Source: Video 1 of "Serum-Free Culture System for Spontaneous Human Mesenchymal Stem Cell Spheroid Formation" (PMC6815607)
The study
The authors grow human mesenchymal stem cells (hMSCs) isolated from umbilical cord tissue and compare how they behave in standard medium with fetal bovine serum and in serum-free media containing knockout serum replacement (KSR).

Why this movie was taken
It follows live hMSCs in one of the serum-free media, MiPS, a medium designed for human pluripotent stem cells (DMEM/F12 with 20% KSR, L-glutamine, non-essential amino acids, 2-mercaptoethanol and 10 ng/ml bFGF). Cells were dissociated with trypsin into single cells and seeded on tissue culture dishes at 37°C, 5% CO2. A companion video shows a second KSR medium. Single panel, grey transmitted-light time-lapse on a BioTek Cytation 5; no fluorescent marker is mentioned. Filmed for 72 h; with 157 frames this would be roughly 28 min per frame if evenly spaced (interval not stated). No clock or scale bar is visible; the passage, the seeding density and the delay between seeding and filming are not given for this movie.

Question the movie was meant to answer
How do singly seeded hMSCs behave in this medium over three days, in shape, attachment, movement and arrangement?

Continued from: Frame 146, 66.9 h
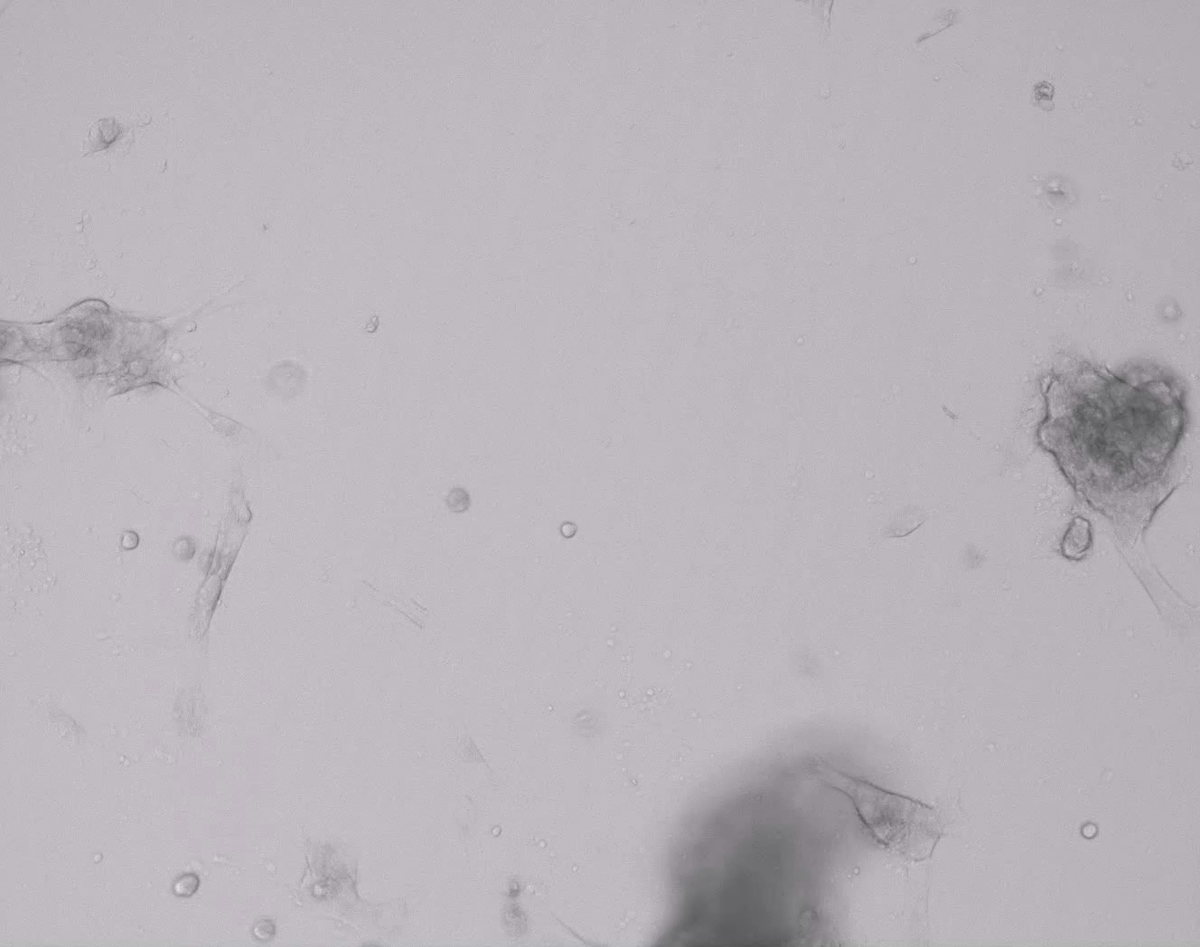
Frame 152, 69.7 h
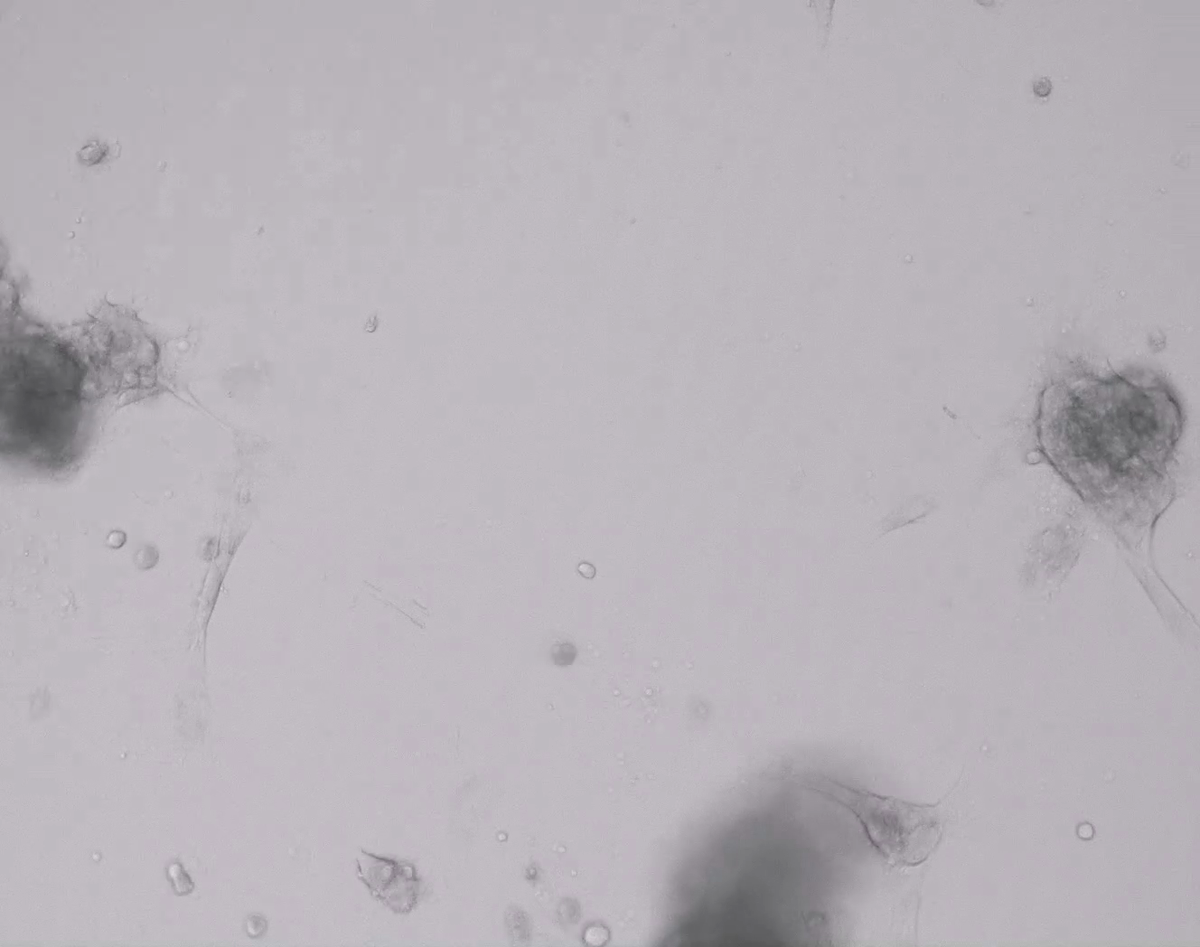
The upper-left cluster has become the surviving anchor for a much larger aggregate that was outside the field, so my note that local grip decides each outcome was too narrow: distant cells joined to it also set its load. The cluster lost its upper process between 68.3 and 68.8 h, but kept its cord and lower process until 69.2 h. By 69.7 h a dense mass, raised above focus, had arrived against it, the cord was gone and the cluster had bunched up. So fast an arrival suggests the mass's outer adhesions failed and actomyosin recoiled it along the cord, though drift into contact is possible. The lower process still holds, now reaching the left spindle.

Lone cells still switch both ways. The round cell touching the right-hand aggregate flattened onto the dish from about 68.8 h and separated, while the upper-left lone cell re-spread, then rounded by 69.2 h. The arched mass and its strut barely changed, so that coupling remains stable.

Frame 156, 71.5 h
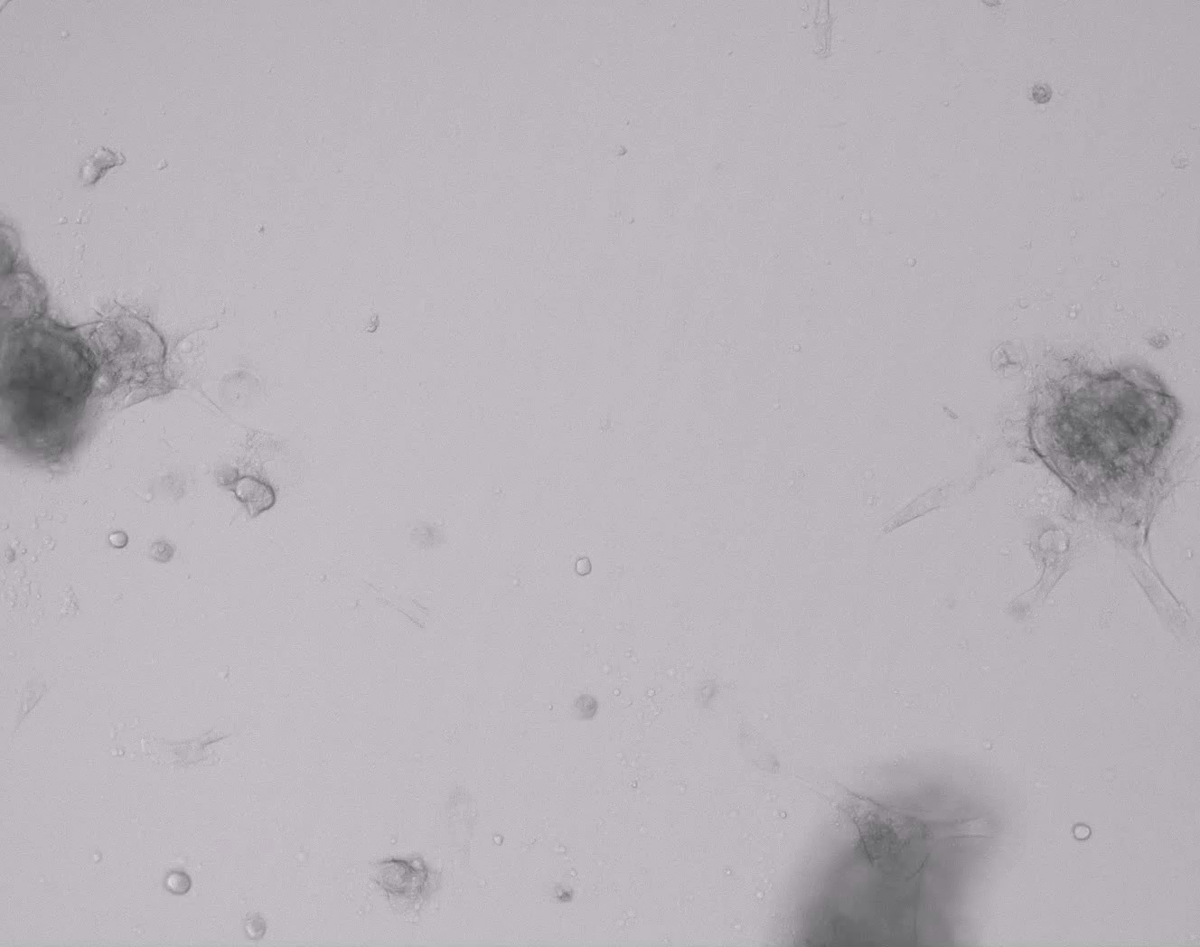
The arched mass has lost its position, so the coupling I called stable at 69.7 h was not. It held until 71.1 h, then by 71.5 h had swung over the lower-right cluster, which scarcely moved and had put out two processes on its far side by 70.6 h. Loose round cells by the mass's base vanished in the same step while others nearby stayed put. Failure of an adhesion below the field, contraction toward the cluster or local flow could each explain this. The cluster's wedge still points to where the mass had been, as a fine strand running toward a thin cell on the dish, so my strut reading may have mistaken an overlying mass for its attachment.

The left spindle recoiled upward by 70.2 h into a compact body beside a round cell, probably after its lower grip failed. A faint flat cell near its old lower end remained and spread.

At the right-hand aggregate, the cell below is drawing out tapered processes and the spindle beside it has lengthened, so spreading continues.

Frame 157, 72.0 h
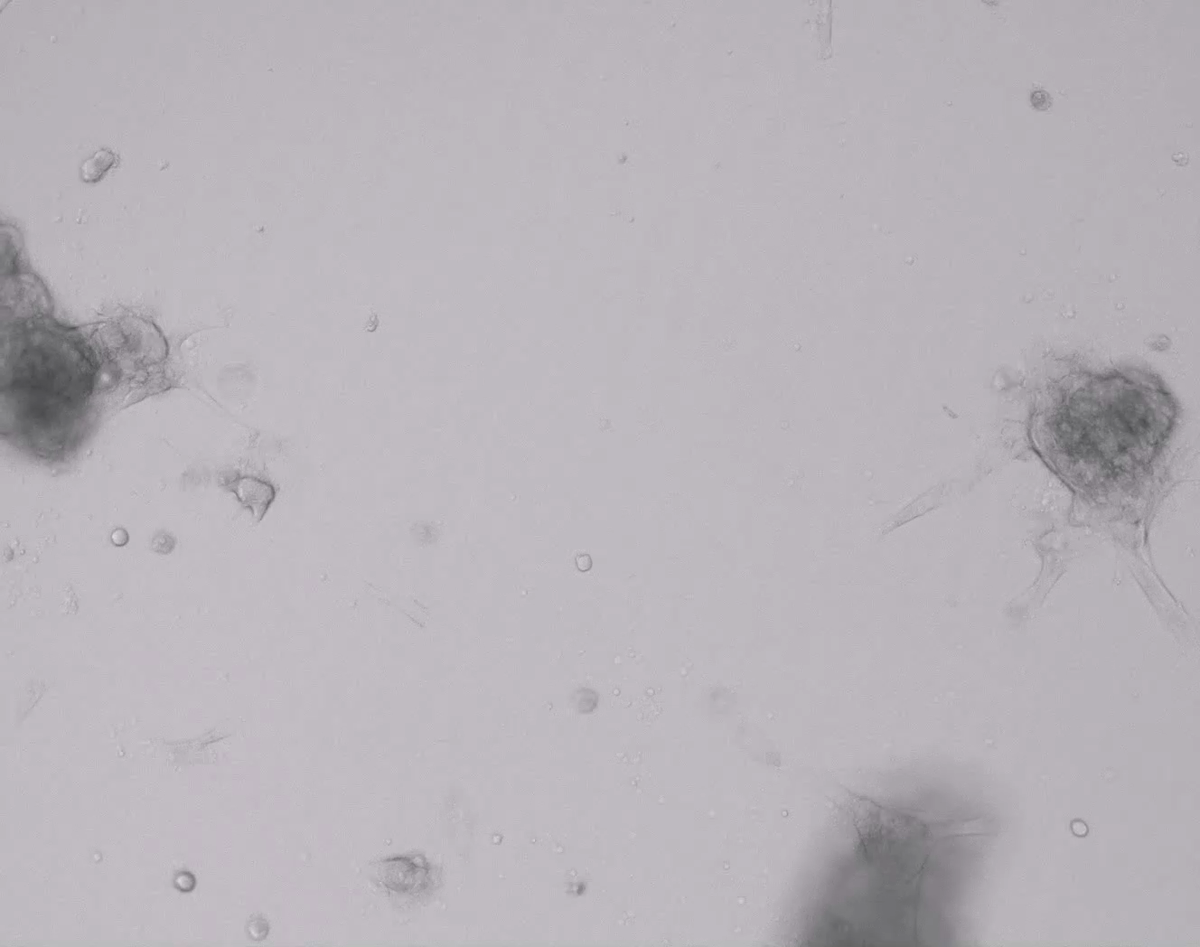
[72.0 h] The culture ends in a brief balance between grip and contraction, with little change in this last half hour. The swung mass has stayed over the lower-right cluster, so it has settled at least briefly rather than floating off, and the left aggregate still holds the dish through its fibrous cluster and thin lower process.

Single cells remain active: the plump body of the cell below the right-hand aggregate has flattened into its tapered process, the compact former spindle has pulled out a sharper point, and the upper-left lone cell has smoothed into a tighter body. Blurred round cells nearby probably just drift in the medium.

Over three days, hMSCs in this medium attached and spread, but repeatedly contracted together into dense aggregates, leaving mostly bare dish and few spindles. Weak matrix adhesion under strong cohesion and actomyosin tension probably explains this, though without a serum control or labels, reduced viability or disturbance could also contribute.

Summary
Umbilical cord hMSCs in this movie behave as a contest between integrin grip on the dish, cohesion between cells, and actomyosin tension, though none of these molecules is labelled. At 0 h the field holds hundreds of mostly round cells and a few spread ones. By 8.8–23.5 h spread cells had gathered round neighbours into clumps, and a spread sheet had recoiled into a dense mass (about 21.7–22.6 h). From about 30 to 36 h many cells re-spread and linked, so some of the early roundness was reversible. A long bridge failed at 38.3 h. An unrecorded gap of several hours probably follows, so later times are nominal. A low sheet then collapsed inward into a tense cord within half an hour (44.3–44.8 h), with streaks along its length. The cord loosened by 51.7 h, but its upper strut recoiled at 58.6 h, and between 59.1 and 59.5 h the network tore off, leaving a thick mass tethered at the field's lower edge. By 72 h dense aggregates and a few spread or round cells remain on mostly bare dish. Weak matrix adhesion under strong tension is the likeliest explanation.

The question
The movie answers the question partly. In this medium, most singly seeded hMSCs start round (0 h). A minority spread, and many join clusters by 23.5 h. Attachment is real but unstable: spindles and sheets form, then round up or recoil. Movement is mostly collective, through merging, stretching and recoil, with little sustained single-cell migration seen. The arrangement goes from dispersed cells to clumps, a connected cord (from 44.8 h), a detached but tethered mass (59.5 h) and compact aggregates (72 h), never an even monolayer. The companion movie in the second KSR medium starts far denser and also ends in compact aggregates on bare dish, so this outcome is not peculiar to MiPS. Without a serum control, viability marker or replicate fields, the movie cannot show that the medium causes this, or how many cells died or left.

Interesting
First, the cells act as one tension-bearing tissue: concave edges, lengthwise streaks, opposite recoil at 38.3 h, and long holding followed by collapse within half an hour at 44.8 and 59.5 h suggest actomyosin load shared across many cells. I am fairly confident of tension, less of what triggers failure. The field-wide change at 38.8 h is probably a recording gap rather than a shared response. Laser cutting, traction-force microscopy and blebbistatin would test it, with logs of acquisition, handling and stage movement.

Second, compaction is reversible: lobes splayed processes after 24.5 h and round cells joined a sheet by 32.3 h. Matrix supply, rather than lost spreading machinery, may be limiting; I am moderately confident. In another serum-free, protein-free medium, an hMSC line attached to bare plastic but only 8% of attached cells had spread by 5 h, and fibronectin or collagen IV restored spreading to serum-like rates, though responses differed between cell sources (PMC4781990). Coating dishes with fibronectin or vitronectin, staining secreted matrix, and blocking integrins or cadherins would separate these.

Third, far fewer cells are visible at 72 h than at 0 h: automated detection finds roughly 620 rounded outlines at the start, 300 at 20.3 h, 150 at 36.0 h and 50 after the tear at 59.5 h. Most of the fall is therefore gradual and precedes the large recoils. Aggregation and spreading account for some, but death, detachment or exit from the field could explain the rest; I am unsure of the shares. Nuclear labelling, a death dye, whole-well imaging and counting floating cells would resolve this.

